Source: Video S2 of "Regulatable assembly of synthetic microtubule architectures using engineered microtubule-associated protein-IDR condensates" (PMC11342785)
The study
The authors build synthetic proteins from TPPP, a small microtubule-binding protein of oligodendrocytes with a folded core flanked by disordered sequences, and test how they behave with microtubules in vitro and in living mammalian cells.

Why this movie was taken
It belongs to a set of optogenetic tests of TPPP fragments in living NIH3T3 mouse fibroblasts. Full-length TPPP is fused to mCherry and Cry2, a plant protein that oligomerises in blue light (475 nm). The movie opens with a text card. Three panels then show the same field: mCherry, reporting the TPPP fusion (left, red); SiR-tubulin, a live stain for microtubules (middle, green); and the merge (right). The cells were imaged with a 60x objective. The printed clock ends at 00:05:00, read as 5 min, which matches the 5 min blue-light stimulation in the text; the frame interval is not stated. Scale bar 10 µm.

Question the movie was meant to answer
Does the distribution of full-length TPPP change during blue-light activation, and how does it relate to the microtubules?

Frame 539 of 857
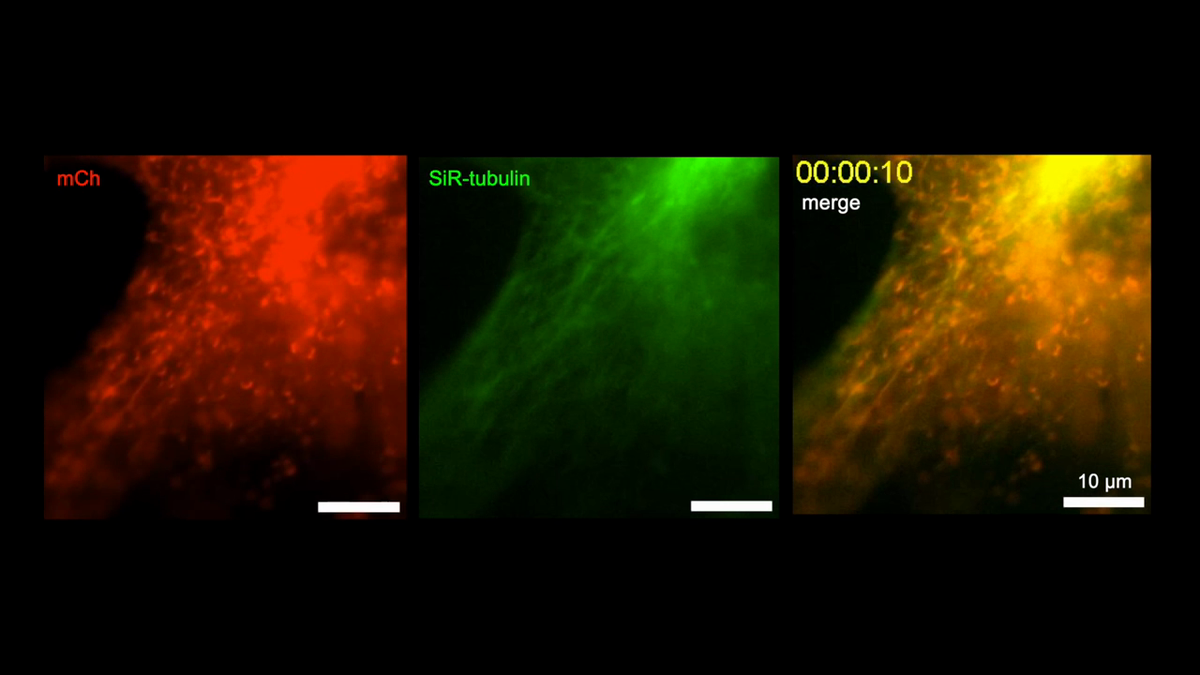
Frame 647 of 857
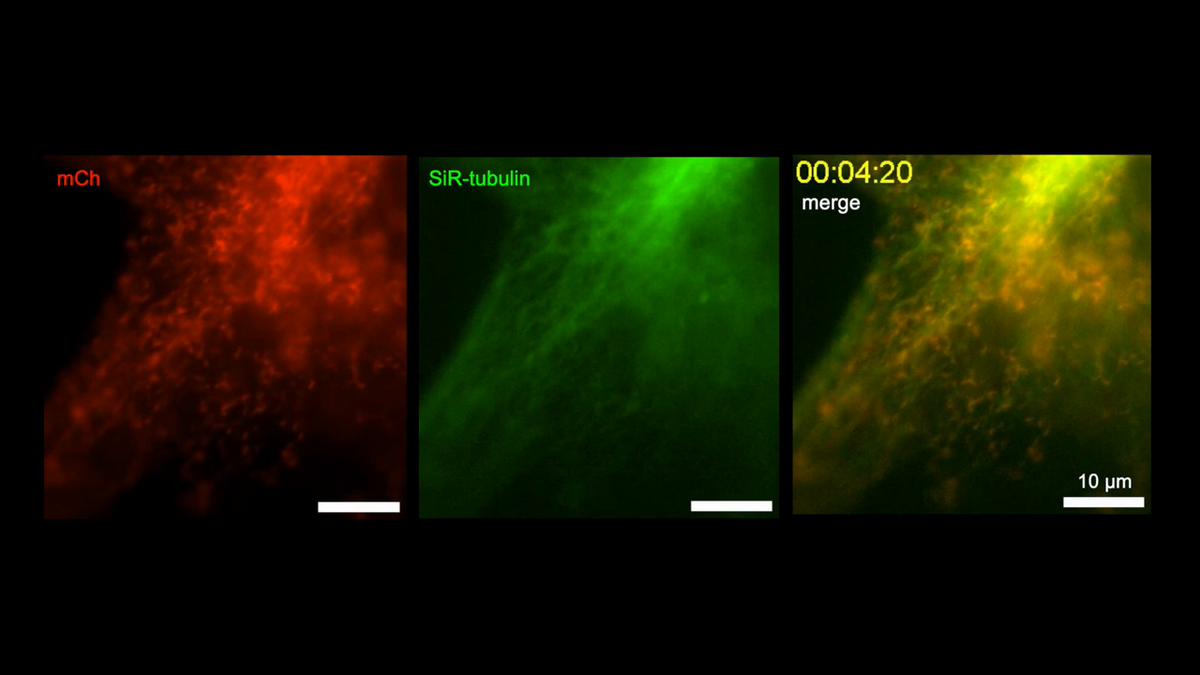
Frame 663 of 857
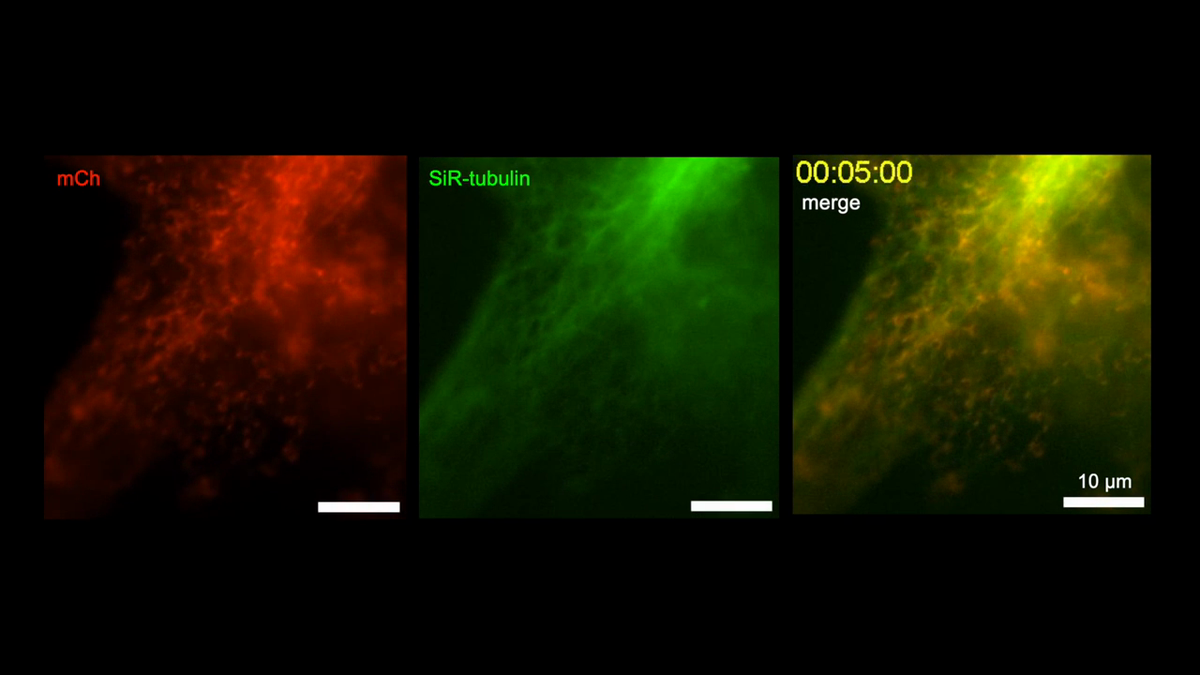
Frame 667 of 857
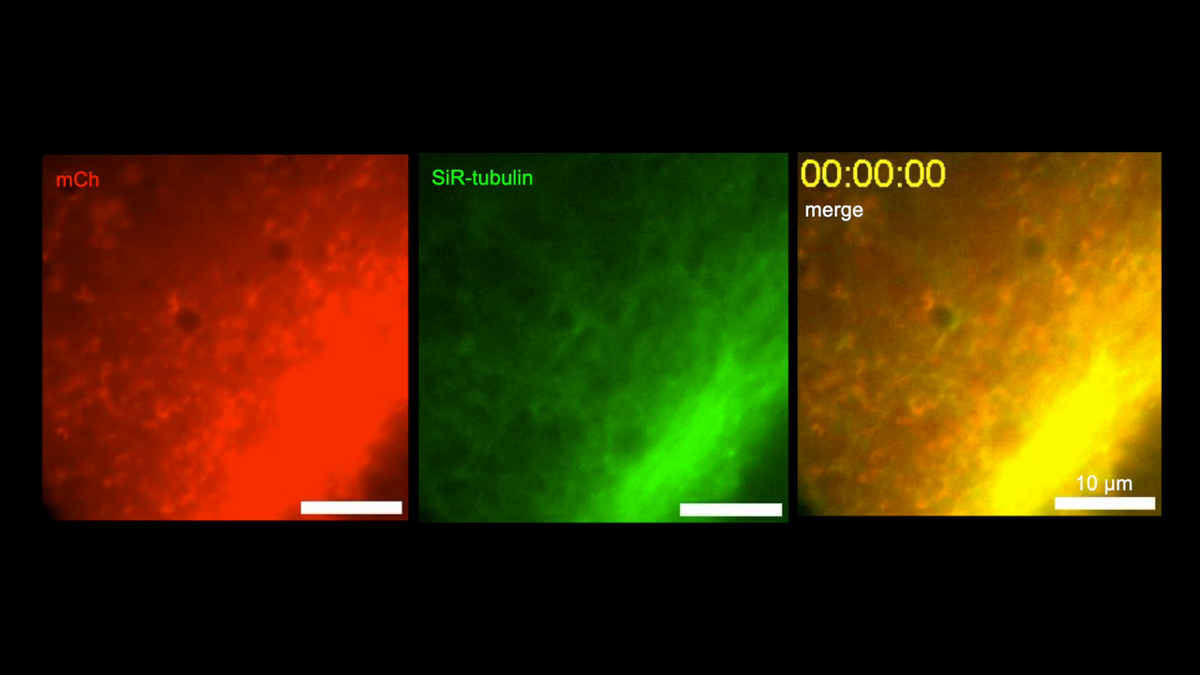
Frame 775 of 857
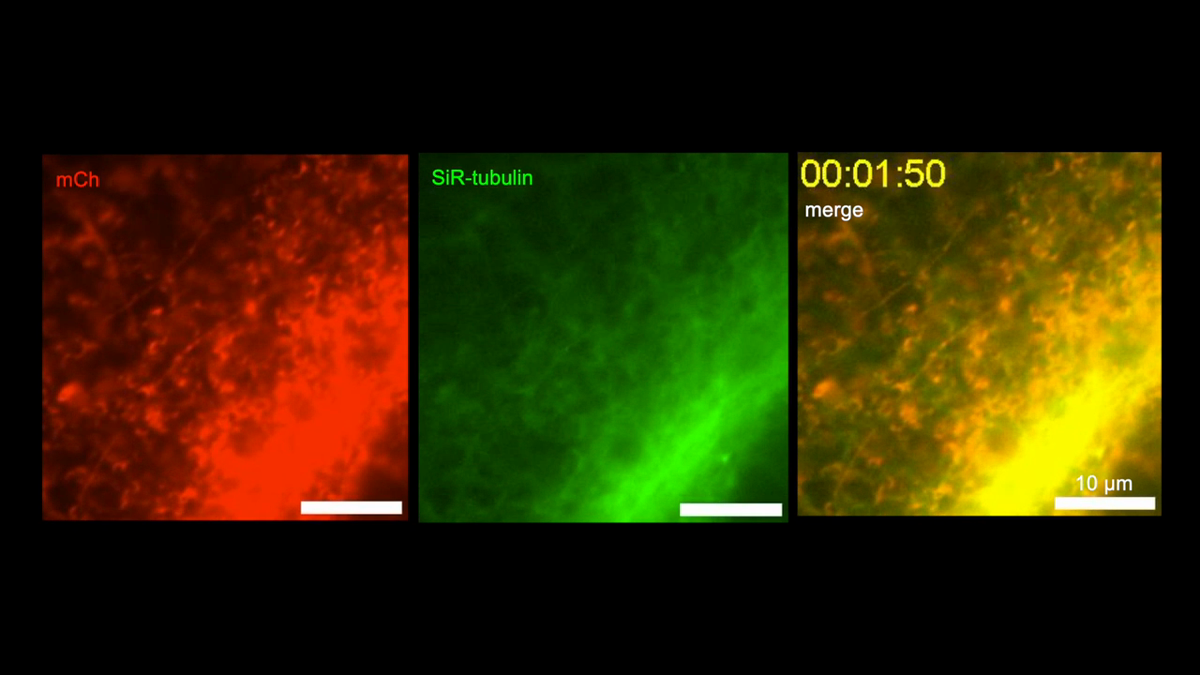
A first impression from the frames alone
Light-driven TPPP clusters are hooks, arcs and small rings rather than round droplets. Frames: within 10 s many clusters are curved threads or partial rings about 1-2 µm across, bending more tightly than neighbouring SiR-tubulin fibres, and many stay curved to 5 min. Knowledge: liquid condensates tend to round up, and Cry2 alone usually gives compact puncta. Inference: TPPP may wet a curved surface (vesicle, endoplasmic reticulum, or short or ring-shaped mitochondria) or build bent polymers. TPPP's reported link to Golgi outposts in oligodendrocytes makes a membrane template plausible, and the microtubule-only reading does not explain these shapes.

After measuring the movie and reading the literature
Light-made TPPP clusters are irregular, few are hooks
In the one filmed fibroblast, clumps of the microtubule protein TPPP formed under blue light are often stretched rather than round, but only a minority are hooks, similar shapes were already there before the light, and they bend no more than the microtubule stain nearby.

What cannot be decided comes first. No organelle marker, bleed-through control or super-resolution image exists for this experiment, so the cause of any hook is untested. All movie numbers come from one cell seen in two zooms.

Blue light turns a hazy TPPP distribution into discrete clusters within one 10 s step. The first reader noted that they are not round. That holds: in 14 of 14 post-light frames the median aspect ratio is 1.58-1.78, against 1.05-1.13 for simulated round spots. Real DDX4 droplets in Movie S4 give 1.40, so the contrast with actual droplets is smaller. Three of four hand-picked curved structures persist or change smoothly across frames, arguing against motion blur. Similar hooks are visible in the authors' Supplementary Fig. 3c.

The stronger wording fails. Strict hooks are 1-9% of objects after light and 3-4% before; the count is a floor, but 80 random peaks are also mostly spots and rods. Red traces curve no more than SiR-tubulin traces or simulated clutter, so 'bending more tightly than neighbouring fibres' is not shown, though that test is weak. Elongation was already 1.58 and 1.66 before light, and 16-34% of pre-light spots coincide with a post-light spot, against 3-4% by chance. Light intensifies some existing sites rather than creating a new shape.

Most evidence places the clusters along microtubules. Red and green fine structure correlate at 0.51-0.62 in register, and ridges run parallel well above shifted controls. Tubulin is brighter along the hook than across its mouth in 12 of 14 post-light frames, beyond 2 SE in 8. Against this, two frames show no preference, hooks are brighter in tubulin than other clusters in only 8 of 14 frames, and some clusters have no visible fibre. Green also changes with red at the light step, slope 0.10, so mCherry leakage may explain part of the agreement.

I favour condensation along and between microtubules, with wetted or chained clusters near the resolution limit (about 0.55); wetting and chaining are inferred. The paper reports clusters decorating the lattice, wetting for related synMAPs and spherical FUS drops, and shows C-CORE beads along fibres, but in the passages read does not describe hooked shapes. A membrane template for a minority remains possible and untested; seven searches found no such report. Interest is low: the shapes are already in print and the proposed cause is unsupported.

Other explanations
1. Membrane template (ER, mitochondrion, endosome, vesicle rim), for a minority: about 0.15. For: persistent loop and Y-shaped branch (a check rows 3-4); bright spots beside dark round vacuoles before light. Against: no marker; curvature not above tubulin or clutter. Organelles lie along microtubules, so tubulin alignment does not exclude it. Untested.
2. Unresolved chains or overlaps of round droplets on no particular scaffold: about 0.2, also a likely contributor to the main account. For: width 0.6-0.85 um leaves few resolution elements; simulated clutter gives equal curvature. Against: simulated spots do not give the elongation.
3. Motion, compression or sharpening alone: about 0.05. Against: shapes persist over 10 s steps and appear in a printed figure.
4. Bent TPPP polymers: about 0.05. No direct evidence; slow cluster disassembly is compatible but non-specific.

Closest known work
Nearest, opened: PMC11342785 (source). Same construct and same shapes visible in Fig. S3c, wetting on microtubules stated for related synMAPs; it does not name or measure the hooks. Left as new: only the shape measurement in one cell (elongated, few hooks, largely pre-existing). PMC6959270 (TPX2, opened in part): a MAP condensing with tubulin on pre-existing microtubules, in vitro and cytosol; no light control, no hooks in passages read. PMC7072251 (TPPP review, opened in part): EGFP-TPPP in HeLa aligns with microtubules, forms aggresomes or perinuclear cages; no hooks in passages read. Not opened, abstracts only: PMC9106579 (stress granules and filaments), PMC13308056 (capillary bundling), PMC5482817 (CRY2clust). Seven searches returned no report of TPPP condensing on curved membrane.

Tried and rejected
Splice and freeze check. Blob segmentation with round-spot null: crashed, rerun. Ridge curvature against tubulin and null: no excess. Contour-versus-chord tubulin test: mostly favours contour, but 1-11 hooks per frame and possible leakage. A check gave no output and is not used. Limits: the automatic hook count misses hooks in crowded or saturated areas (overlays); the curvature null itself curves because blurred spots merge, so a check cannot exclude a small excess; simulated spots do not model real optics; the four tracked structures in a check were chosen by eye. My first draft called the Fig. S3c cell 'different'; that is not established and is withdrawn.

